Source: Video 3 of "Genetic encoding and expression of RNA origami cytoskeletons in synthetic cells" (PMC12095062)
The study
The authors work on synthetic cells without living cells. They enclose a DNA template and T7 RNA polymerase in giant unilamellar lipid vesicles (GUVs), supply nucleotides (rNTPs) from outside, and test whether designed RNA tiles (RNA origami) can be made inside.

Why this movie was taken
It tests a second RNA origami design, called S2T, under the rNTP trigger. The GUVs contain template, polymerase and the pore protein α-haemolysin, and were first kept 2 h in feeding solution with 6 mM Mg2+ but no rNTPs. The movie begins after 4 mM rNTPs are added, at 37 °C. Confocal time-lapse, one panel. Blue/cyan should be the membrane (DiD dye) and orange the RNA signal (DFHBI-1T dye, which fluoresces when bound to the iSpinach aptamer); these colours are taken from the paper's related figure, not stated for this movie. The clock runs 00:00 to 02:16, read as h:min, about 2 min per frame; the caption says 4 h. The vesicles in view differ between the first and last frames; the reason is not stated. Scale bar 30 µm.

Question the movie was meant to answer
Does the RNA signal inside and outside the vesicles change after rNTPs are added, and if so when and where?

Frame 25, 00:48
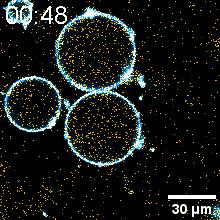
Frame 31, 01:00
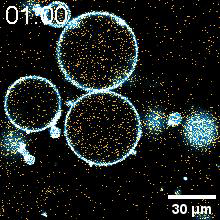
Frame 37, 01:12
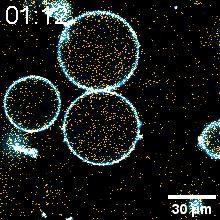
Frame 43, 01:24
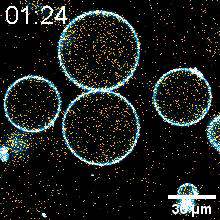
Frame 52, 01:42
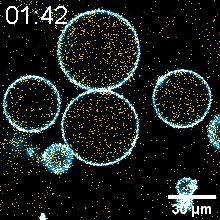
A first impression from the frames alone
Large vesicles look split into an 'on' and an 'off' class rather than a continuum. Frames: the original, partner and fourth GUV end at roughly twice the RNA-channel density of the third, and the centre of the fifth is sparse like the third. The third also stays close to the original's level just after feeding. The third and fourth are similar in section size and share the same solution, so size and outside supply do not explain the split. Inference: the low vesicles may be transcriptionally silent, not merely slower. An all-or-none step could be missing, such as enough functional pores, both template and polymerase being present, or enough internal Mg2+. Chance uneven loading across only five vesicles could look the same.

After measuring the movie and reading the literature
Some synthetic cells make far less RNA
In one drop of the same food, three artificial cells ended about twice as bright with new RNA as a fourth, but that dim one was also slowly brightening, so it looks like a weak or late starter and not one that is switched off.

The decisive test came out against the on/off reading: the low vesicle is not shown to be silent. Two tests the claim needs cannot be run: a two-peak test on hundreds of vesicles, and labelling of template, polymerase and pore. The cause is therefore untested.

What is seen. After feeding, the original vesicle's lumen signal doubles in two hours, from 0.047 to 0.092, while the outside stays near 0.013-0.017. The partner ends at 0.115, the fourth at 0.100, the third at 0.052. In equal central discs 3 of 4 followed vesicles are 2.0-2.3 times the third. The rims are equally sharp and the gap holds at every threshold; the third and fourth match in size. The fifth is in focus for about three frames and supports no class.

Is the third vesicle off? It enters at the level the original had just after feeding. Then it brightens: its slope is positive at all six disc sizes, clearly so at radius 16-20 pixels and not significantly at 10-14, while two empty patches stay flat. In the last 50 minutes it rises 0.0163±0.0040 per hour, as fast as the other three within error. The whole-lumen slope alone is not significant (p=0.07). Weak or late is better supported than silent.

Other movies. In Video 4, 11 of 12 tracked vesicles rise and 1 stays at background for over two hours. The risers form a lower group of 7 and an upper, adjacent group of 4, slightly favoured over one peak; adding the silent one reverses that preference. Twelve vesicles cannot settle the shape. In Video 1 one vesicle exceeds two smaller ones two- to fourfold. Video 2 has a single vesicle.

The paper. Fig. S6b shows this experiment only as a mean over ten vesicles. In Fig. S8b, 15 of 15 fed vesicles of this design lie above the unfed range; if two in five were off, that has probability 0.0005, provided sampling was random as stated. Unfed vesicles in Fig. S28 differ in baseline too. The authors name chance loading of polymerase, template or pores. Protein loading elsewhere has a coefficient of variation near 0.3, like the 0.29 among the 11 risers, and other encapsulated reactions have non-reacting minorities.

Verdict: a real twofold difference, most likely a weak or late starter in an unevenly loaded batch (about 80%; the cause is inferred). An all-or-none failure keeps about 8%, resting on one small vesicle in another movie. This is ordinary and already explained in kind.

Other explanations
1. True on/off split from a missing all-or-none component (about 8%). For: 1 of 12 Video 4 vesicles at background (0.012 against 0.010) for over 2 h; G3 starts at G1's unfed-like level. Against: 0 of 4 followed vesicles in this movie is shown to be silent, as G3 rises late; with the silent one included, Video 4 prefers one peak (BIC -46.0 against -42.7, n=12, weak); 15 of 15 fed S2T GUVs in Fig. S8b are above the unfed range, which has probability 0.0005 if 2 in 5 were off, 0.035 if 1 in 5, provided sampling was random as the legend says.
2. Late arrival or different history (about 6%). Against: G4 arrives at about 01:20, after G3, yet is bright at once.
3. Optical cause: membrane haze, debris glow, field position, size (about 6%). G3's signal falls inwards from 0.07 to 0.04, so haze adds to its lumen and the true gap may be larger. Size is not a predictor in Video 4 (rho 0.18, p=0.59, n=12). Baselines also differ between unfed vesicles (Fig. S28), so part of any end-level difference need not be RNA made.

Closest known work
Nearest: PMC12095062 (source, opened). Same vesicles; names chance loading of polymerase, template or pores as the cause of uneven outcome. Left over: only that individual S2T vesicles in this movie differ about twofold and one starts late, which the averaged curve hides.
PMC12280161 (opened, passages): clock proteins in GUVs, loading CV ~0.3, gamma distributed, vesicles oscillate or not. Same idea that graded loading gives apparent classes; other reaction, loading method, no pores.
PMC6003926 (opened, passages): RT-PCR in GUVs, at most about 60-64% react, tied to template copies. Same non-reacting minority; few-copy, exponential amplification.
PMC4390888 (opened, passages): empty and filled vesicles coexist with skewed loading; smaller vesicles, no feeding.
PMC10838264 (opened, passages): DFHBI-1T transcription readout in giant vesicles; no link to vesicle area; no pores.
PMC13232557 (abstract only): image sorting of gene-expressing liposomes.

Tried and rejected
Focus or rim blur (equal rims); size (G3 and G4 matched; no size trend in Video 4); threshold choice; debris glow as sole source of G3's rise (far half rises too, marginally); background drift as source of G3's rise (empty patches flat); late arrival. A check's background: contaminated by debris, unused. Video 1's small vesicle spikes near 1 h and then falls, a tracking or focus fault, so only its late level is used. Video 4 GUV 'M': tracking failed; three hand-placed frames give 0.028±0.004, little weight, not in the 12. Two-peak test run on 12 Video 4 vesicles: inconclusive at this n; impossible with 5 vesicles here. Labelling of template, polymerase and pore cannot be tested from these data.

